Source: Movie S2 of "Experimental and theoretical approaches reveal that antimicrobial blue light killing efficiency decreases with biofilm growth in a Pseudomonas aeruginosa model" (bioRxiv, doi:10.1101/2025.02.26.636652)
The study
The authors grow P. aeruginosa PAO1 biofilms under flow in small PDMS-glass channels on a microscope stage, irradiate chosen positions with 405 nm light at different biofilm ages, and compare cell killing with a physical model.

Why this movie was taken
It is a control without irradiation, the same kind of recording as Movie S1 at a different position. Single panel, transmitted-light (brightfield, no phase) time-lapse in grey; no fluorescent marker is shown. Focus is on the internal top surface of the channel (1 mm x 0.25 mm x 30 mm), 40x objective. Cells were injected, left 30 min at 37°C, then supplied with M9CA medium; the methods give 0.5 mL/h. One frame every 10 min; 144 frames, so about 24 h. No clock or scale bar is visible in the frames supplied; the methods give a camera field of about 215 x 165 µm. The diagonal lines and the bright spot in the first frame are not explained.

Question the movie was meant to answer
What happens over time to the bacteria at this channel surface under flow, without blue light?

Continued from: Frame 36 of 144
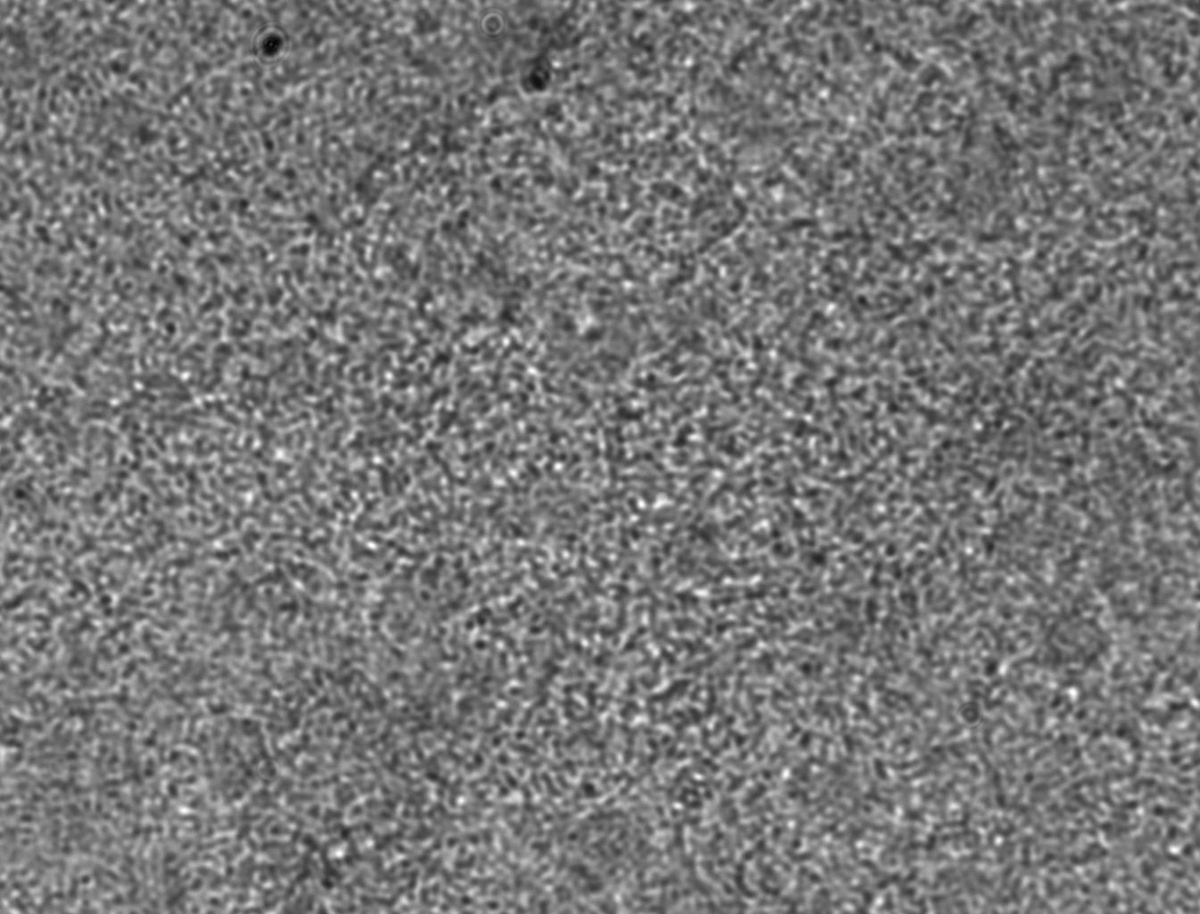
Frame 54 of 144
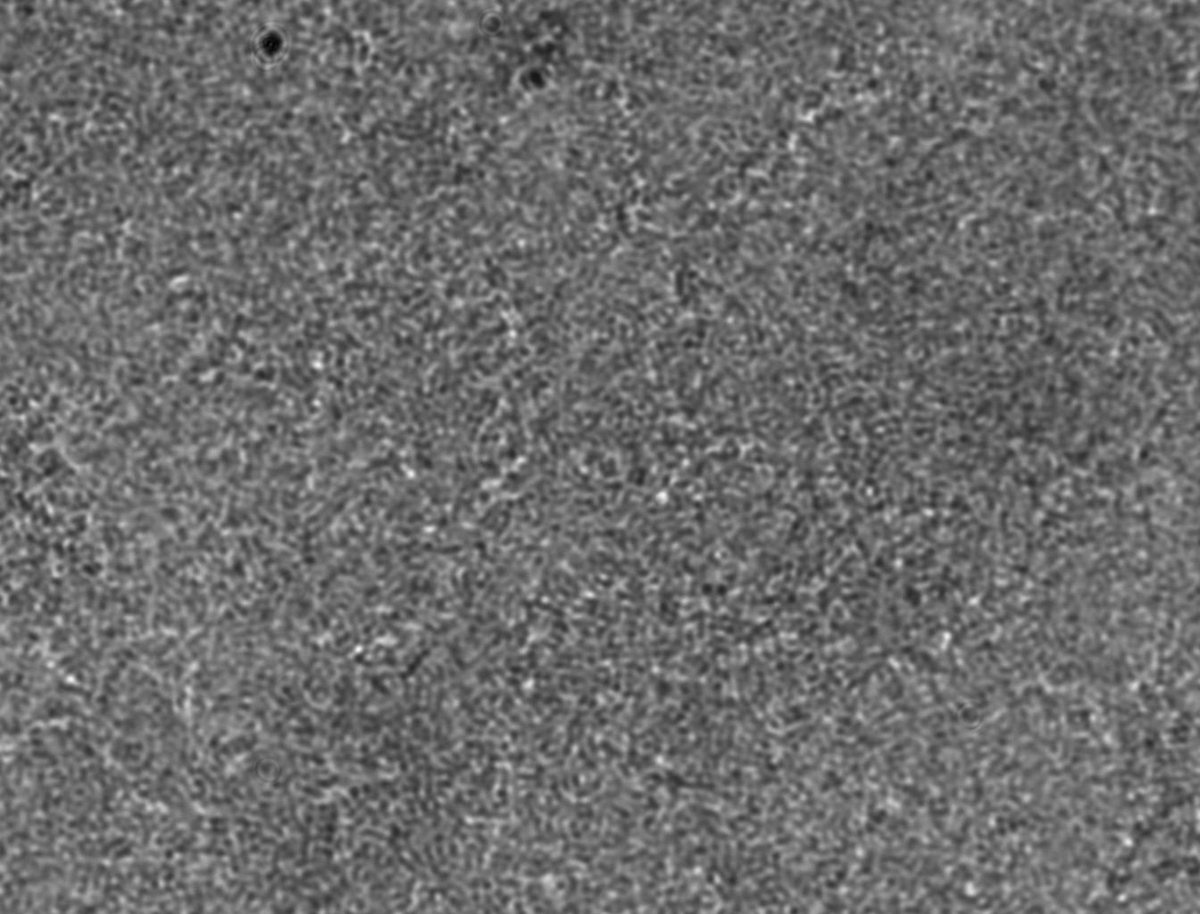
PAO1 thickens from a crowded layer into what is probably a multilayered biofilm, since growth can no longer widen its cover. Over these three hours the field steadily lets about 9% less light through; in other biofilm channels such attenuation tracks biomass [PMC5389662]. The light had stayed constant while the surface was mostly bare and falls faster here than before frame 36, so growth explains this better than lamp or focus drift. The measure sums ceiling and floor, so it does not give this layer's thickness.

Meanwhile the coarse grain of frame 36 gives way to a weaker texture by frames 42-45, then recovers some contrast by 54. Many overlapping cells would blur one another this way, with daughters moving upward or lost to the flow. Cells mix fastest here: around frames 36-42 only about a fifth to a quarter of the pattern survives 10 minutes, and by 54 slightly more does.

A coarser patch in the lower right corner stands out by 45-48, gains a distinct edge by 51 and fades by 54. It may be a looser or raised group that was then covered, rearranged or partly shed; no detachment is directly visible. The broad dark area right of centre was there from the start and is optical.

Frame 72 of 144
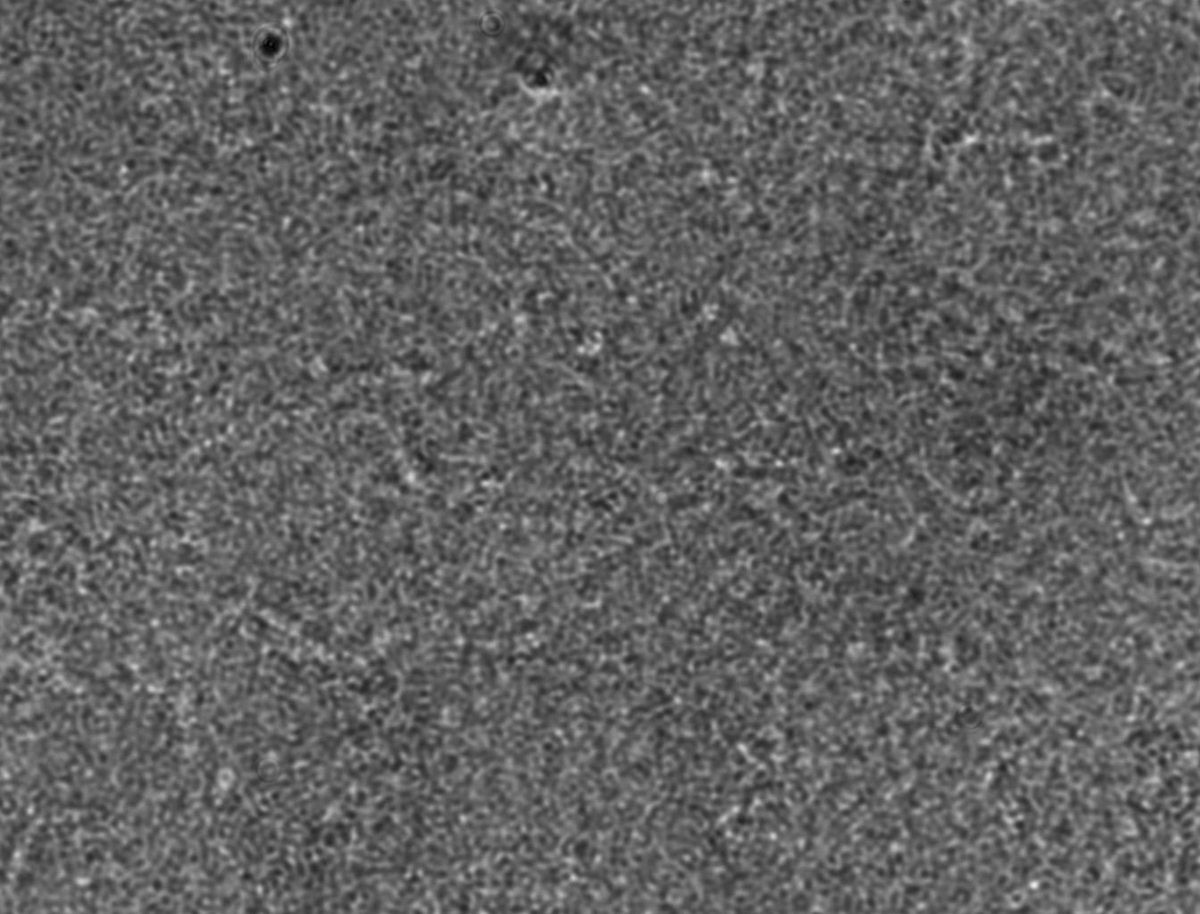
PAO1 goes on adding biomass while its cells begin to hold their places, the first sign of consolidation since the surface closed. Light transmission falls another 10% over these three hours, the fastest loss so far, so net growth clearly exceeds loss to the flow. With the small movements of the field removed, about half of the fine pattern at frame 72 matches that of 10 minutes earlier, against less than a third at frame 54. The slowing is seen in every part of the field, so it is general and not confined to a few clusters.

Some structures last longer. A bright pair near the centre, present by frame 57, holds its site through 72, and a short nearly horizontal row right of centre lasts from about 60-63. Elsewhere, a thin V-shaped row around frame 69 becomes a single slanting row by 72, so fixation is still partial.

Psl, Pel or extracellular DNA could be binding the cells: in other work Psl forms a matrix that holds PAO1 in the biofilm and on the surface [PMC2654510]. Cells jammed by their neighbours, or moving less as oxygen runs short, could look the same. No sloughing or local thinning is visible.

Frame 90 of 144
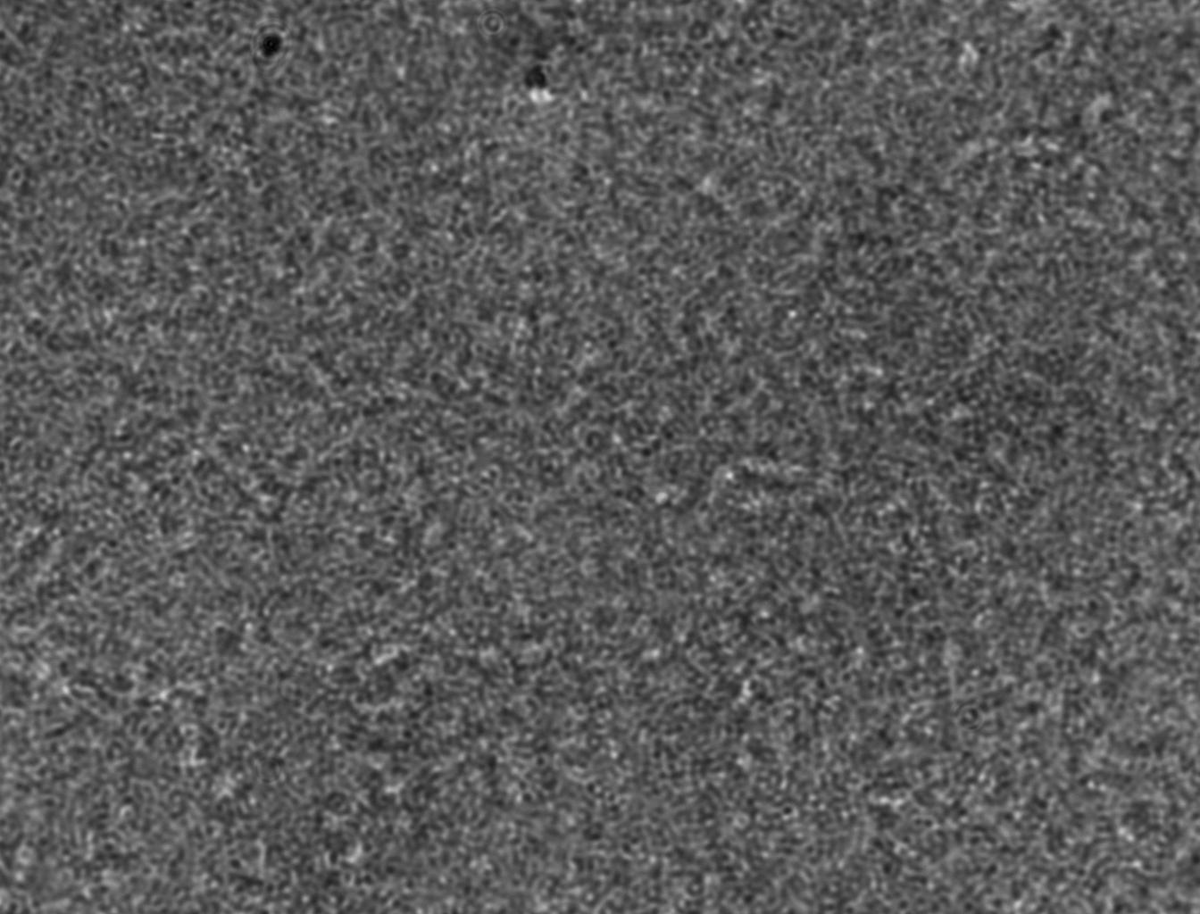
PAO1 continues to thicken and to settle: light transmission drops a further 8% over these three hours, somewhat more slowly than before, and the arrangement of the biofilm becomes much more stable. Between neighbouring frames the field jumps sideways by up to about 1.6 µm, which makes the grain seem to change; once that is removed, over 60% of the pattern at frame 90 persists for 10 minutes and about 40% for an hour. Every region shows this, so consolidation is general, with slow rearrangement inside it. Accumulating matrix, close packing or reduced motility could each explain it.

The nearly horizontal row right of centre keeps roughly its site to frame 90, though its outline changes. Bright marks and a short row in the upper right hold throughout. The central bright pair fades by about frame 75, so some long-held groups are still covered or broken up.

The lower right corner again turns coarse around frames 75-78 and smooths by 84; cells there may be raised, then covered or partly shed. No sloughing is visible. Slower light loss fits growth that is limited by oxygen or nutrients deep in the biofilm, or greater loss to the flow, but gain still exceeds loss.

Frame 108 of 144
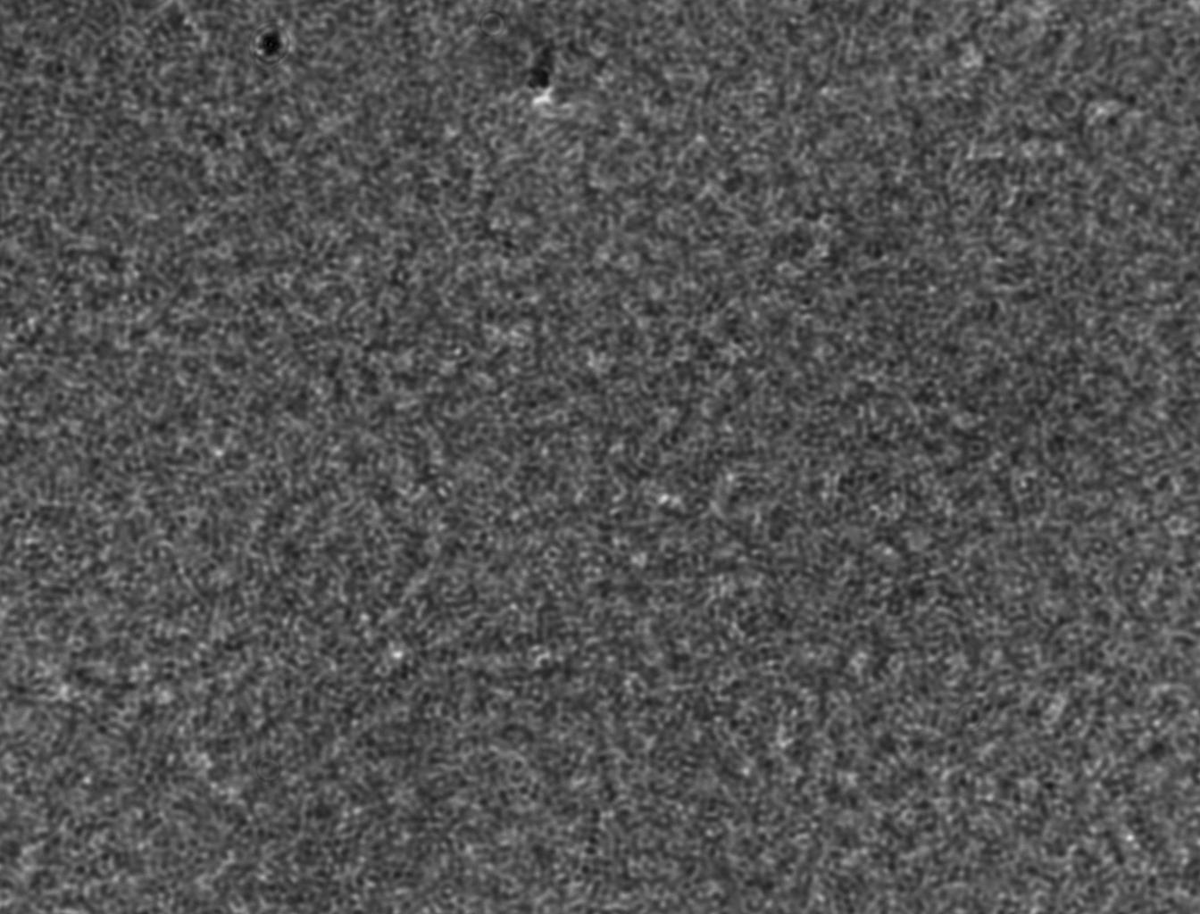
PAO1 becomes steadily more fixed in place over these three hours while the biofilm keeps thickening. Light transmission falls another 7%, in every part of the field, so division still outpaces loss to the flow. After allowing for movement of the field, about two thirds of the fine pattern carries over each 10 minutes, and nearly half of its structure is common to the whole interval, in all regions. Cells or small groups are therefore staying put for hours. Matrix holding them is a likely reason, but jamming in a dense stack or slower movement in poorly oxygenated layers would look similar in transmitted light.

In the upper right, two bright marks and the short row beside them persist, and a small bright cluster above and left of centre becomes visible from about frame 96. The nearly horizontal row right of centre breaks up by about frame 96, leaving only a faint short curve, so local rearrangement goes on. The bright mark near the centre sits at the optical spot of the first frame and carries no information about cells. No sloughing or local thinning is visible.

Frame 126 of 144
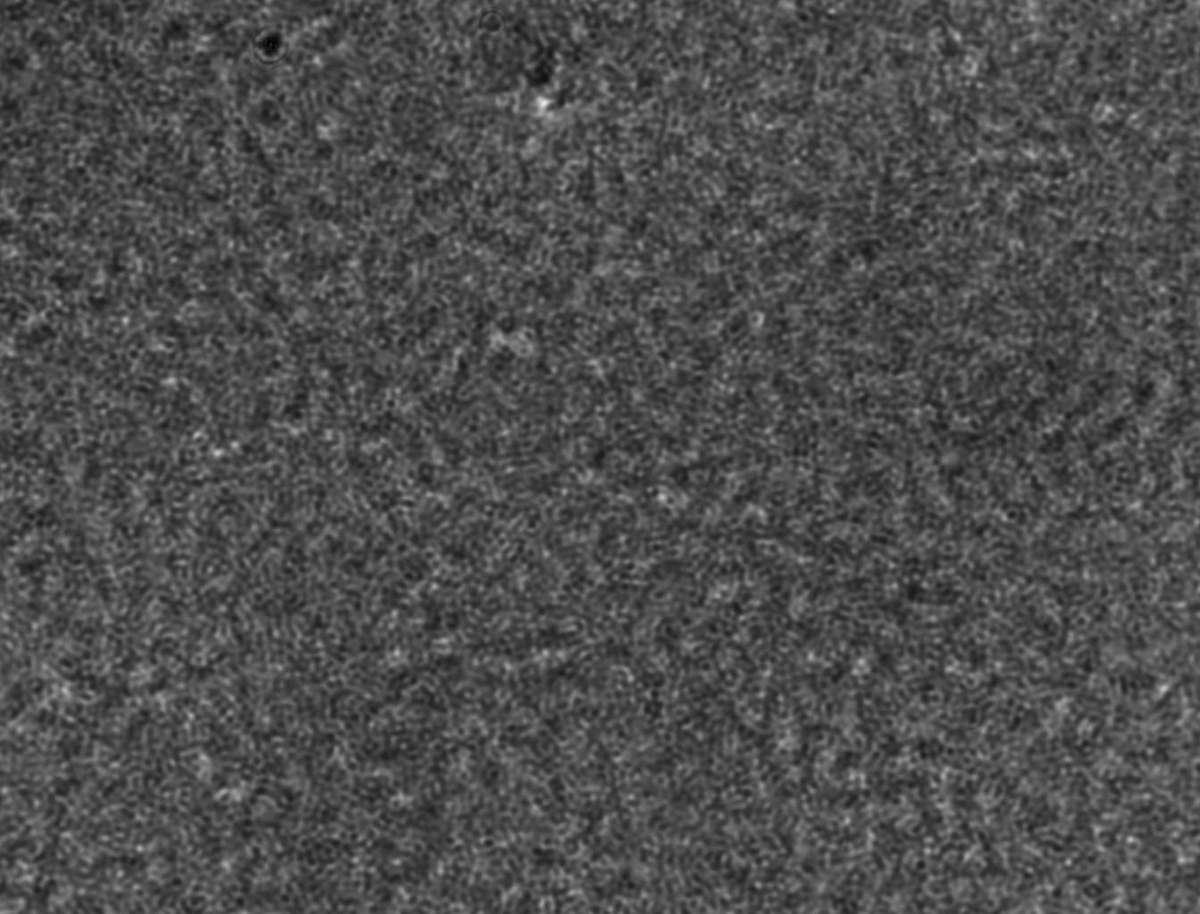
PAO1 is still adding biomass, not at a steady state: light transmission falls another 7% over these three hours, at a nearly constant and only slightly slowing rate, and every part of the field darkens. Growth that is linear instead of exponential is expected when only cells near oxygen and nutrients divide, although loss to the flow would also slow the gain.

The arrangement is now largely conserved. With movement of the field removed, about 70% of the fine pattern persists for 10 minutes and more than half for an hour, across the whole field. The small bright cluster above and left of centre grows clearer and holds its site, as do the upper-right marks and one toward the left edge. Cells may be bound there in shared matrix, though changing refraction could also reveal groups already present. A short slanting row beside the cluster at frame 117 is lost by 120, so some cells still shift.

The dark body near the upper edge keeps its site and only changes in outline, which fits debris seen through thicker biomass. No sloughing or new bare surface is visible.

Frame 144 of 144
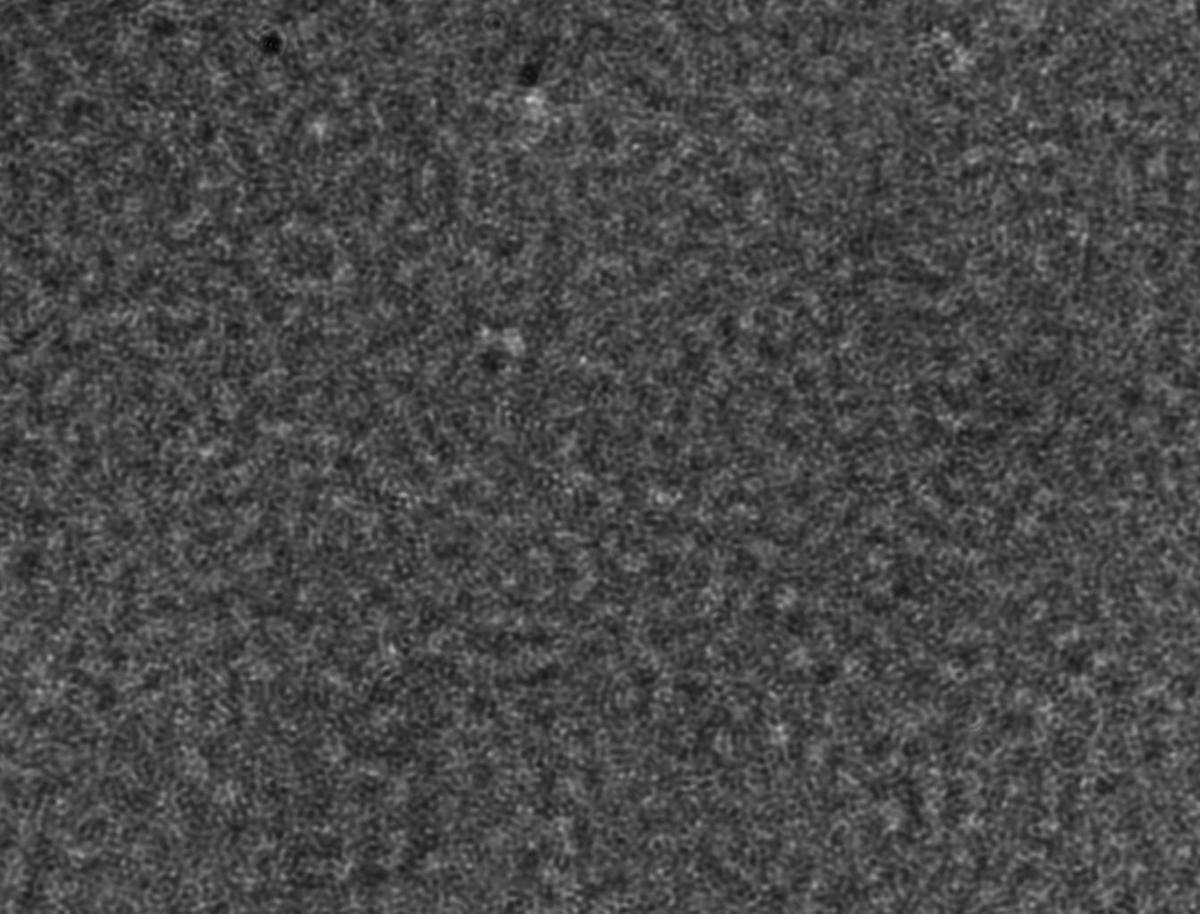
PAO1 ends the day as a closed, probably multilayered biofilm that is still thickening and largely fixed in place. Light transmission falls a further 6% in these three hours, so about 44% of the initial light is now held back, fairly evenly: slightly more at the left and centre than at the right. The gain has slowed a little but shows no plateau, so division still outpaces loss to the flow; ceiling and floor biofilm both contribute.

The cluster above and left of centre keeps its site for all three hours and by frame 144 has a dark spot beside it. It is only the clearest case: allowing for movement of the field, more than half of the fine pattern is common to the whole interval everywhere, while weaker marks such as the one at the left edge fade. Matrix binding, dense packing or reduced motility could explain this; transmitted light cannot separate them.

No sloughing or bare surface is visible. Without blue light, then, cells closed the layer within about five hours, kept it closed to 24 h, and went on accumulating biomass while their positions became fixed. Viability and matrix remain unseen.

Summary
P. aeruginosa biofilm gain depends on attachment, division and surface crawling outpacing detachment and removal by flow. PAO1 begins as scattered rods and loose groups (0 h). At about 1 h 10 min (frame 8) loosely held rods are abruptly lost from the middle of the field. Cover recovers within about 20 minutes, with crowded patches at the flanks by 1 h 40 min (frame 11), and then roughly doubles each hour. Winding rows of rods extend inward by 2 h 40 min (frame 17). The last recognisable bare pockets close by about 4.5 h (frame 28), and the layer is evenly grainy by 5.5 h (frame 34).

Cells then probably stack into a multilayer. Transmitted light, constant while the surface was mostly bare, falls by 44% by 23 h 50 min. The loss is fastest around 9-12 h and slower afterwards, but never stops. Cells mix most freely at about 6-7 h, when about a fifth to a quarter of the fine pattern survives 10 minutes. By the end about 70% does, over the whole field, once small movements of the stage are removed.

The bright spot, the upper-left dark body and the broad shaded areas are optical.

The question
Without blue light, the bacteria colonise this surface, close over it within about five hours, and keep thickening and becoming fixed in place for the rest of the day. Frames 1, 11, 17, 23 and 28 show spread and closure; frames 34 to 144 show no sloughing, local thinning or plateau. The companion recording at another position closes about an hour earlier, without the loss at frame 8, and then shows the same light loss and slowing of rearrangement. The answer is clear for cover and strong for net biomass gain. Attenuation tracks biomass in similar channels [PMC5389662], although it sums ceiling and floor and lamp drift is not independently excluded. Whether cells stay alive or make matrix cannot be read from transmitted light.

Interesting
1. The whole biofilm consolidates: the arrangement that changed within minutes at 6 h lasts for hours by 20 h, in both recordings. Psl-rich matrix could hold the cells [PMC2654510], but jamming or reduced motility in poorly oxygenated layers could do the same. Confidence: high for the slowing, low for the cause. Test: track sparsely labelled fluorescent cells by confocal imaging with matrix stains in wild type, psl and pilA mutants, and after DNase or Psl-degrading hydrolase.

2. The centre fills last, from crowded flanks (frames 11-28). The loss at frame 8 cleared mainly the middle, so this pattern may be a local accident; the companion position lacks both the loss and the central gap. Confidence: moderate. Test: log flow and bubbles, and map many positions.

3. Rows of rods reuse the same course. One lower-right row kept its site over frames 15-27 while its cells rearranged. Psl or eDNA paths could guide crawling, though a surface feature could too. Confidence: low to moderate. Test: image every few seconds, stain Psl and eDNA, and compare pilA and psl mutants.

